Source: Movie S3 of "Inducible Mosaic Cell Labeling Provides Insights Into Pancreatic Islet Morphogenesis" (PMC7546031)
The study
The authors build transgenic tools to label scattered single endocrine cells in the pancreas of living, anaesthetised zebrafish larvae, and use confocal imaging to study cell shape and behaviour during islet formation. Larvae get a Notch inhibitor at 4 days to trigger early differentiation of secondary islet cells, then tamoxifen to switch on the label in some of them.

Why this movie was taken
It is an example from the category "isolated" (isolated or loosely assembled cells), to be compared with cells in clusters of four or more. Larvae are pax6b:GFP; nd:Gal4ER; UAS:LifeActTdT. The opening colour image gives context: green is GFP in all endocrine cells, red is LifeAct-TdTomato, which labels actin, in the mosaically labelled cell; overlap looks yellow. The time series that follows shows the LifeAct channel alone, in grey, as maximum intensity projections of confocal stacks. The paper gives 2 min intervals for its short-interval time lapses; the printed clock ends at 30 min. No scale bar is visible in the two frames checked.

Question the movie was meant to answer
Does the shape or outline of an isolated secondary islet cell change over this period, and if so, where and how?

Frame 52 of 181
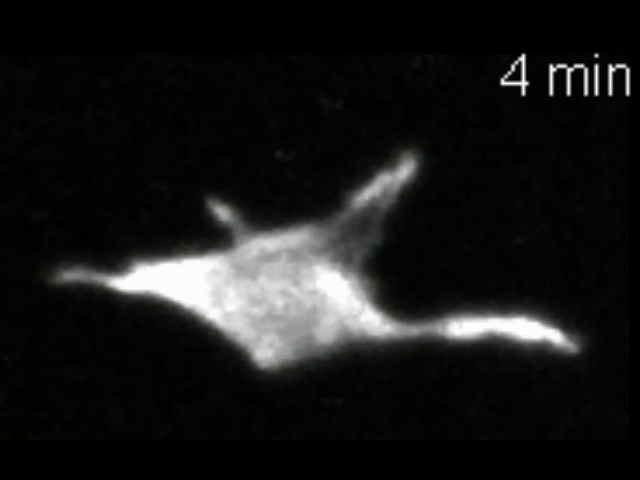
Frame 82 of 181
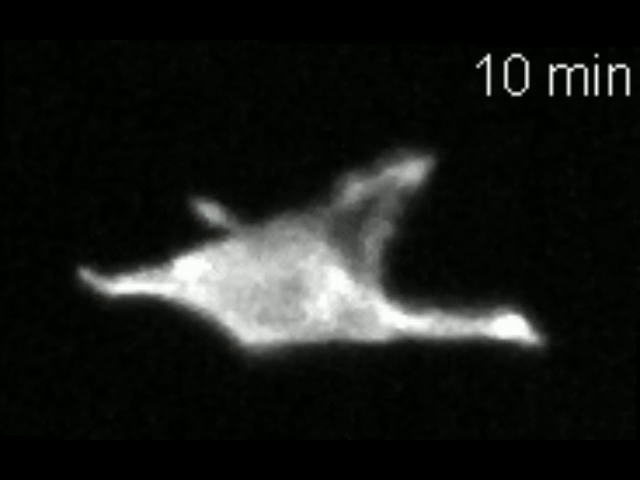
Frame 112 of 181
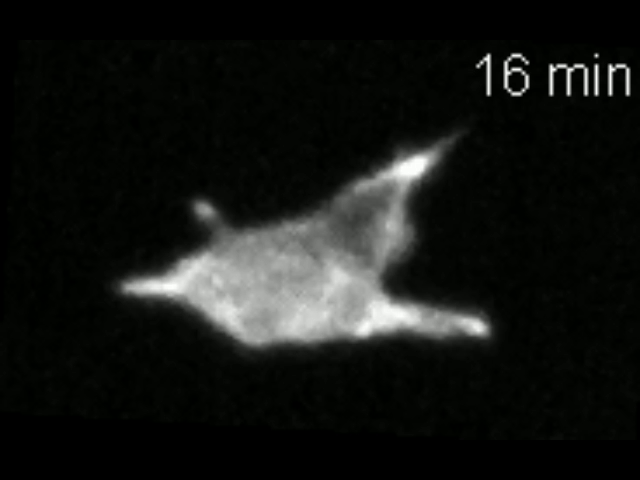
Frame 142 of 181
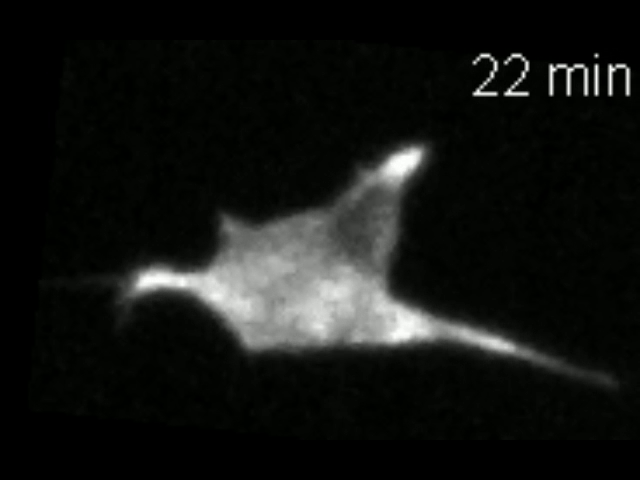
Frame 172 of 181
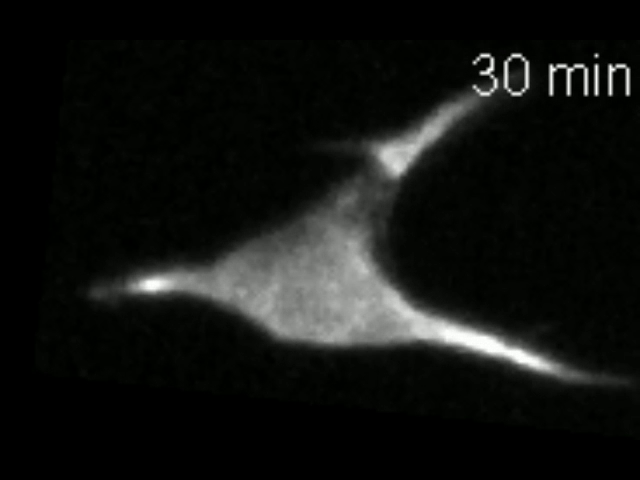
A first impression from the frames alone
The old stopped tip appears to remain as a LifeAct-rich node while new arm grows past it. Frames: the long arm shortens to a bright knob by 14 to 16 min. A thin extension then grows beyond it from 18 min. A LifeAct-rich swelling stays on the shaft at nearly the old knob position at 18 to 28 min, strongest at 24 and 28 min, before the whole shaft brightens at 30 min. The swelling drifts outward slightly, so it is not perfectly fixed. Inference: the knob may be a semi-permanent anchor, or a local actin store, that sets where retraction stops and regrowth begins. The notes treat the knob as a tip that resumes growth, but not as a landmark kept within the regrown arm. The free process may do something similar, with a bright patch near its shortest tip position at 22 and 30 min, but this is weaker.

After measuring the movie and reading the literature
Thin actin arm regrows past a bright patch
In one arm of one young zebrafish islet cell, a bright actin patch stayed near the place where the arm had stopped shrinking while a thin new extension grew past it, much as a nerve growth cone sends out new filopodia.

What cannot be tested comes first. Whether the bright patch is an anchor, a store, or sets where retraction stops would need a membrane marker, an adhesion reporter and cutting experiments; none exists here. What follows rests on one regrowth of one arm of one cell.

The long arm shrinks for 16 minutes and then grows out again. While it shrinks, its bright LifeAct patch moves in at about half the speed of the tip. When regrowth starts, the tip runs out at once and the patch does not follow. From 18 to 30 minutes the brightest point stays within a few pixels while the tip varies by tens, and its distance to the free arm's bright patch is also steady. The observation is therefore real and unlikely to be a registration artefact. The patch is not simply the thickest stretch, since the shaft nearer the body is wider and dimmer.

Several measurements narrow it. The patch steps about 13 pixels outward as regrowth begins. It dims at 20 min and then brightens. Its outer edge spreads outward, and by 30 min it has become a long saturated band. It is thus a discrete patch at five of six late time points, and its exact steadiness is overstated by saturation. The cell's left arm also regrows, but its later patch lies about 29 pixels behind the old tip.

The layout was there before the stop: at 0-2 min the same arm already had a bright club with a thin thread beyond. The free arm sends out a thread, loses it and sends it again from one bright patch. All three other movies show a bright stub with thin extensions, but none shows a patch kept for many minutes after a stop and regrowth. In S2 the bright end holds for one interval and then advances; in S5 it moves partly with the tip; in S4 it is steady but there is no regrowth. The simplest reading is a growth-cone-like process whose filopodia come and go from an actin-rich end.

The paper reports filopodial extension and retraction, scoring length only. This cell appears static in Figure 7B, and S8 shows similar ends in other cells without comment. The nearest opened paper shows a growth-cone centre that stays put while the periphery collapses and can resume growth. What is left as new is small: a single example in an islet cell in a living larva. Kymographs of raw stacks from many arms would show whether it recurs.

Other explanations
1. Contact or matrix anchor that sets the stop and restart point (about 15%, may coexist). The needed tests (adhesion or cadherin reporter, GFP over time, laser cut) cannot be run here. For: steady brightest point; the context image shows the arm over a GFP-positive neighbour, though its shape does not match 0 min. Against: the patch moved inward with the arm until 16 min and 13 px outward at regrowth; not seen in 0 of 3 other movies' arms for a comparable time.
2. Passive remnant or store (about 5%). Against: node/body rises from 0.91 to 1.7. Display scaling limits this.
3. Thicker or overlapping stretch (about 10%). Needed test: a membrane marker, not available. Against: the shaft nearer the body is wider but dimmer, no bulge in width at the node, and a maximum projection does not sum overlap.
4. Loss and re-formation at the same place, or passing actin waves (about 10%). Not excluded at 2 min intervals, given the dimming at 20 min. Against: no travel of the brightest point.
5. Registration or splicing artefact (<3%). Against: steady distance to the free-arm patch, and tip and patch behave differently in the same frames.

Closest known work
Nearest, opened: PMC3705140, LifeAct in NG108-15 neurites: in 11 of 25 collapses the centre of the growth cone stays intact and stationary while lamellipodium and filopodia are lost, and outgrowth can resume; it also cites regrowth along neurite remnants. Same: stationary end, periphery lost and rebuilt. Differs: cultured neuronal cells, the neurite does not retract in that mode, and what stays is the central domain, not a LifeAct-bright patch. Left as new: only the cell type, the living-larva setting, and the patch staying within a regrown arm, once. 
PMC10924819 (opened): leading-process growth cone of migrating neurons collapses and re-extends behind a leading filopodium; no retained patch tracked. 
PMC6168249 (opened): moving LifeAct blobs stall where fly dendrite branches emerge; side branches, blobs travel. 
PMC4167701 (opened): filopodial shaft adhesions mature with lamellipodial cycles in fibroblasts; bears on the anchor idea. 
PMC5818004 (opened): same laboratory, extension and retraction of fine endocrine protrusions; no retained patch in the passages read. 
PMC4381785 (not opened, abstract): actin patches that seed filopodia.

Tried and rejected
Notch and corner landmarks in a check jumped between features and were discarded; the corner was redone in a check, the notch was not used. Distance from the body core falls at 28-30 min because the core centre moves. Free-arm tip lengths at 6-8, 18-20 and 28-30 min are truncated or contaminated by the clock, so only patch position is used there. The bright-end edge measure contradicts a fixed bright zone and is reported as a limit. The context colour image does not match 0 min, so node and neighbour could not be overlaid. Searches 18, 28, 29, 31 and 34 found no paper on such a patch in islet cells; they cover titles and abstracts only.

